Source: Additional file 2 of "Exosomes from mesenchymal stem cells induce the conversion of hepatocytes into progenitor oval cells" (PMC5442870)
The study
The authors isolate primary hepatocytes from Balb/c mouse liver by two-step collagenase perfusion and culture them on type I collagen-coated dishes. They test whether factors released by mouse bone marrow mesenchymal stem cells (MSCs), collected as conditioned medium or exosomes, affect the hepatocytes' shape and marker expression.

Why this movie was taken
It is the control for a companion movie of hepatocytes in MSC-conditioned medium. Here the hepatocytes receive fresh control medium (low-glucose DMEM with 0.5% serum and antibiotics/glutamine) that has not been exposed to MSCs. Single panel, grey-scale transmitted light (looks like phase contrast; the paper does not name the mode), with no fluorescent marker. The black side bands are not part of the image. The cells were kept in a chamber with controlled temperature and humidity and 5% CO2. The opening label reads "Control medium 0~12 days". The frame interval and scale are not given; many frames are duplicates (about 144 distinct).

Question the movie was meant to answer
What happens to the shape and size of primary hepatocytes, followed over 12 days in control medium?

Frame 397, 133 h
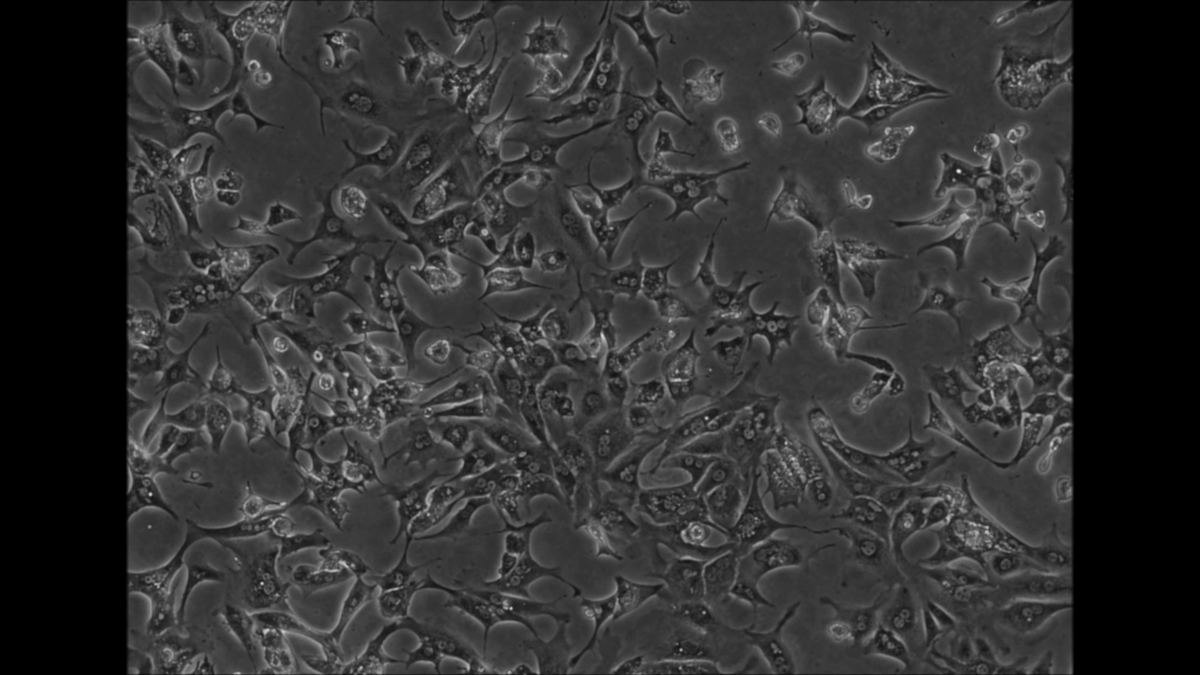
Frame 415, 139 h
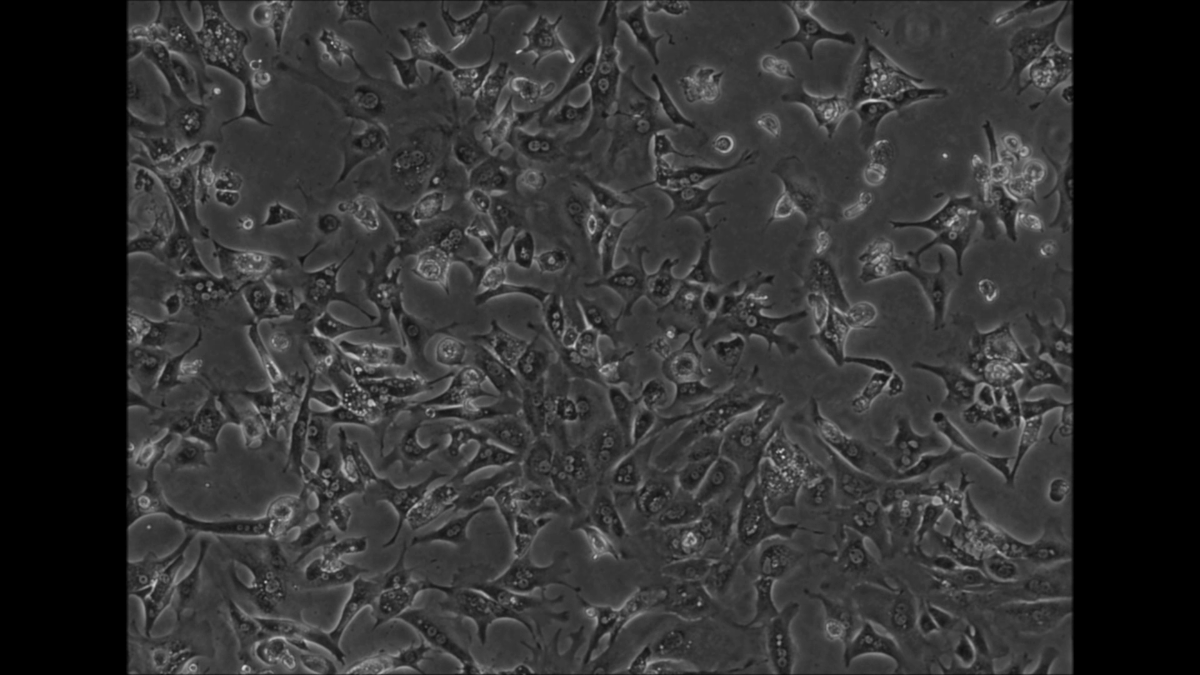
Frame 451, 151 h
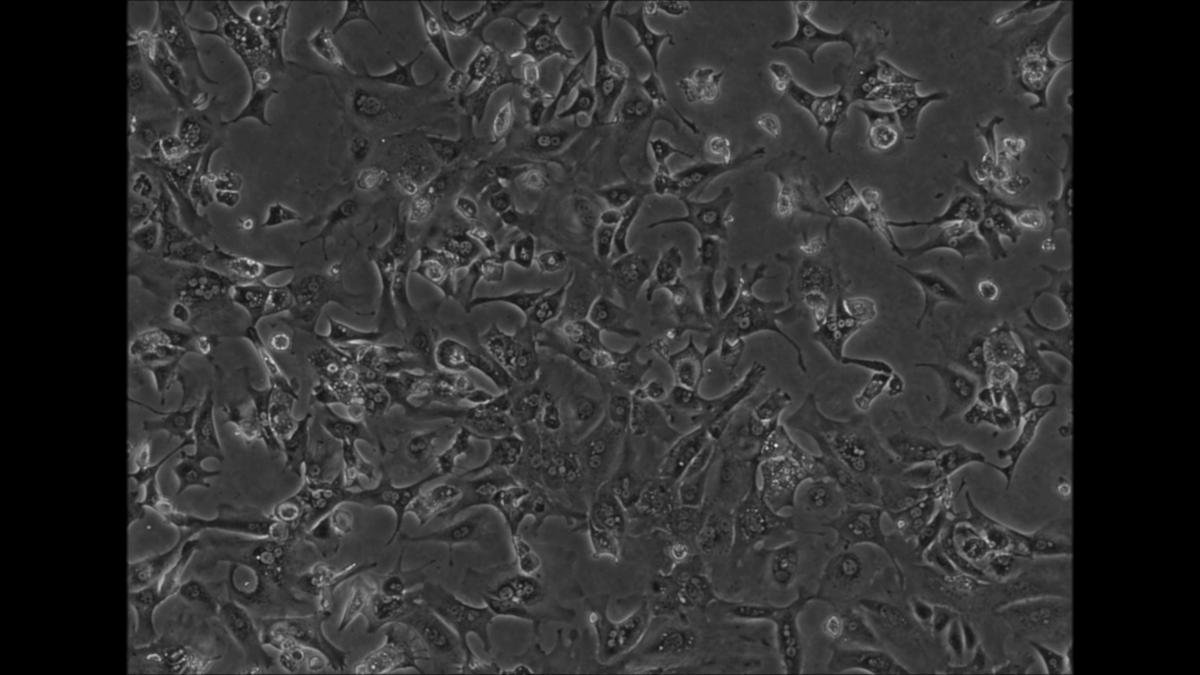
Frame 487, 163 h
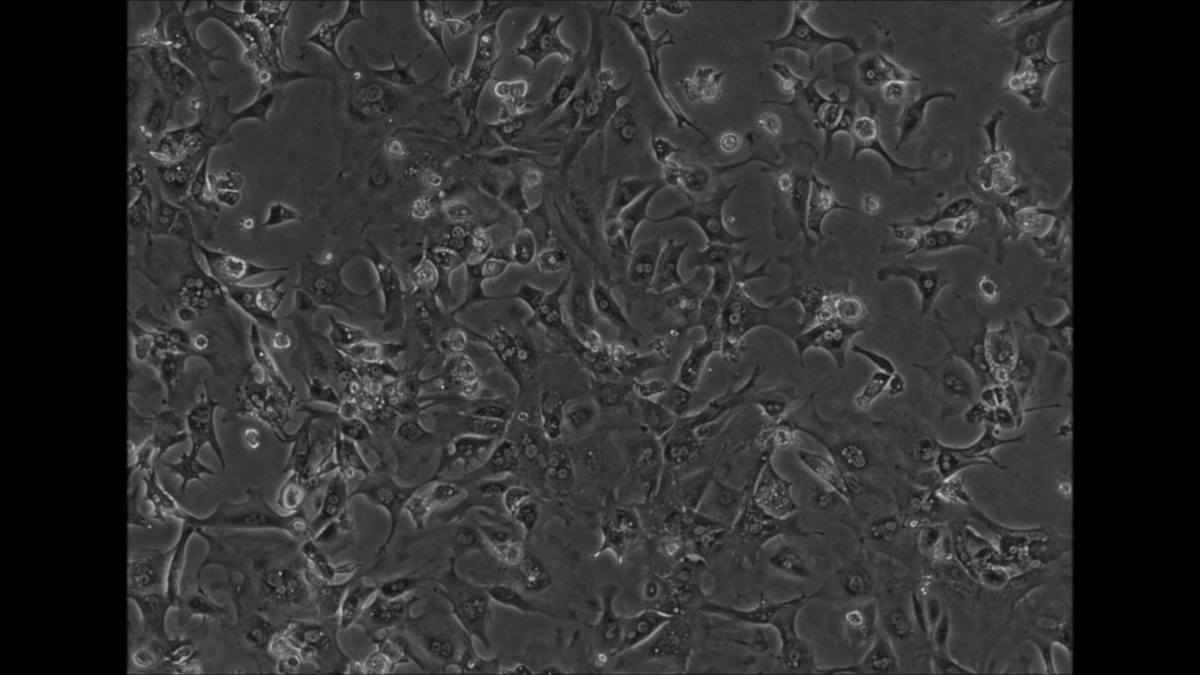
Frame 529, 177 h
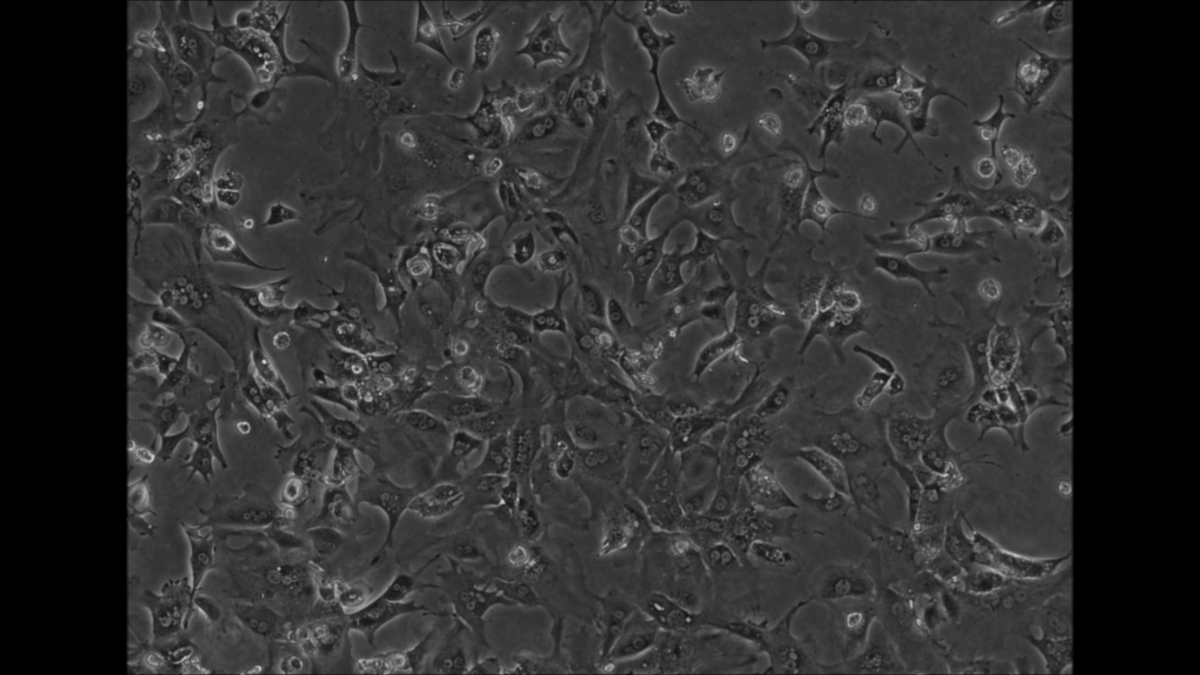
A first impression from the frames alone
Some isolated cells freeze in shape and place for days while neighbours keep moving: a possible third fate. Seen: several isolated cells keep nearly the same outline and position across many successive frames, while surrounding cells stretch, round and relocate. The V-shaped cell keeps its bent form from about 123 h through the field jumps at 133 and 203 h and breaks up only around 214-222 h. The ruffled upper right cell and the small triangle persist far longer. The notes divide cells into remodelling survivors and bodies that round and wash off, and these fit neither group. Established: dying cells usually bleb, fragment or detach, whereas arrested or cross-linked cell remains can stay anchored. Inference: they could be senescent or ATP-depleted cells locked by rigid actomyosin, dead cells preserved by stable adhesions or transglutaminase cross-linking, or very quiescent living cells. If they are dead, counts of attached cells overstate survival. If alive, isolation may arrest motility.

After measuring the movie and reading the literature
Dead-looking liver cells stay anchored for days
In one 12-day film of mouse liver cells, five of seven objects examined closely stopped changing and stayed in place for about three to six days; they look like dead cells still stuck to the dish, but no stain was used to test whether they were dead.

Whether these cells are dead was not tested: the movie has no viability dye and none can be added. What is seen is a shape change followed by days of stillness.

Three of the four named objects hold still, and five of seven objects measured stay above a correlation of 0.75 for more than 48 h without a break. All seven were picked by eye, so this is not a population rate. The V object and a right-hand cluster fail, at 12 and 14 h. By contrast, random tiles last a median of 4 h, and 4 of 240 exceed 48 h. At a 72 h lag only 3-5 patches survive, and displaced controls essentially never match. Distinct images are about 2 h apart, and jumps were corrected.

The 'notched cell' is a couplet whose two cells lose their bright rim at about 24-26 and 30-32 h. It then holds for 131 h, dips to 0.69, and is 0.90 at the end. The triangle contracts by about 93 h and holds for 147 h. The ruffled cell holds for 77 h from about 135 h, then drifts to 0.74, though its outline is still recognisable. The V is several retracted bodies that swing and crumple against a spread cell.

Death with continued attachment is the best explanation for these three, at about 80%. Granules as well as outlines stay put. The triangle puts out no protrusion when a live cell touches it. Against this, halo loss was seen in only one of three, and the triangle stays dark and intact. Its tip appears drawn toward the neighbour while its correlation falls, so a weak response cannot be excluded. Quiescent or senescent life remains possible at about 15%. Isolation is unlikely as the cause, because the couplet and triangle stopped while touching other cells; the ruffled cell does not decide it.

The conditioned-medium movie does not settle specificity. It has less persistent area at 72 h, but late values match the control at 24 and 48 h. The items inspected were mostly small rounded bodies.

The source text passages and Figs 2 and 3 do not describe the class. The nearest paper opened already links loss of motion with death and retained attachment; pyroptotic remains also keep structure. Only the duration in primary hepatocytes may be new. Propidium iodide with a mitochondrial dye would decide.

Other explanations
1. Living senescent or deeply quiescent cells: about 15%, highest for the triangle. For: dark, intact, granular. Against: granules hold position for days, where ordinary tiles last 4 h. Needs viability and senescence staining; cannot be run.
2. Living cells arrested by isolation: about 3%. Against: couplet and triangle (2 of 3) stopped while touching other cells, and cleared surroundings came later. The ruffled cell does not discriminate: it became static at about the time its neighbour separated.
3. Rigor actomyosin or transglutaminase cross-linking: a mechanism for persistence within the dead-cell explanation, not an alternative to it; untested, no more than 15% for either as main cause.
4. Duplicate frames, drift or display: under 1%.
5. Different cells in the same place, or dirt: under 1% for these three; origin and continuous detail are visible.

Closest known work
Nearest: PMC6994697 (opened), label-free phase imaging of prostate cell lines. Dead cells no longer showed significant change in a Cell Dynamic Score, and lytically dying cells stayed adherent throughout. Same: loss of motion marks death, attachment retained. Left as new: only the duration, about 3-6 days unbroken, in primary hepatocytes, and only if these cells are dead.
PMC11695261 (opened): pyroptotic corpses keep stable F-actin projections for up to 24 h; different trigger and cells.
PMC10611922 (opened): organelles retained in pyroptotic corpses.
PMC3312890 (not opened; abstract): astrocytes engulf corpses, a contrast.
Eight title-and-abstract searches found no days-long adherent hepatocyte corpses; a limited search.

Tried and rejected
Persistence map first returned nothing; rerun. Absolute count of frozen cells rejected: 35-38 blobs in control and 18-34 in conditioned medium at 48 h lag, many tiny specks or fragments. Treatment comparison rejected: late values match at 24 and 48 h, and fields differ in density and focus. Fixed-shape V cell rejected (12 h). Right cluster fails the 48 h rule (14 h). Nbr1 rejected as a control because it overlaps the triangle. Isolation as cause rejected for 2 of 3; the third does not discriminate. Medium change as a general trigger rejected: ruffled cell and crescent start at the 133 h jump, couplet and triangle do not. That the jumps are medium changes is inferred. Earlier wording of '6-10 days' narrowed to unbroken runs.

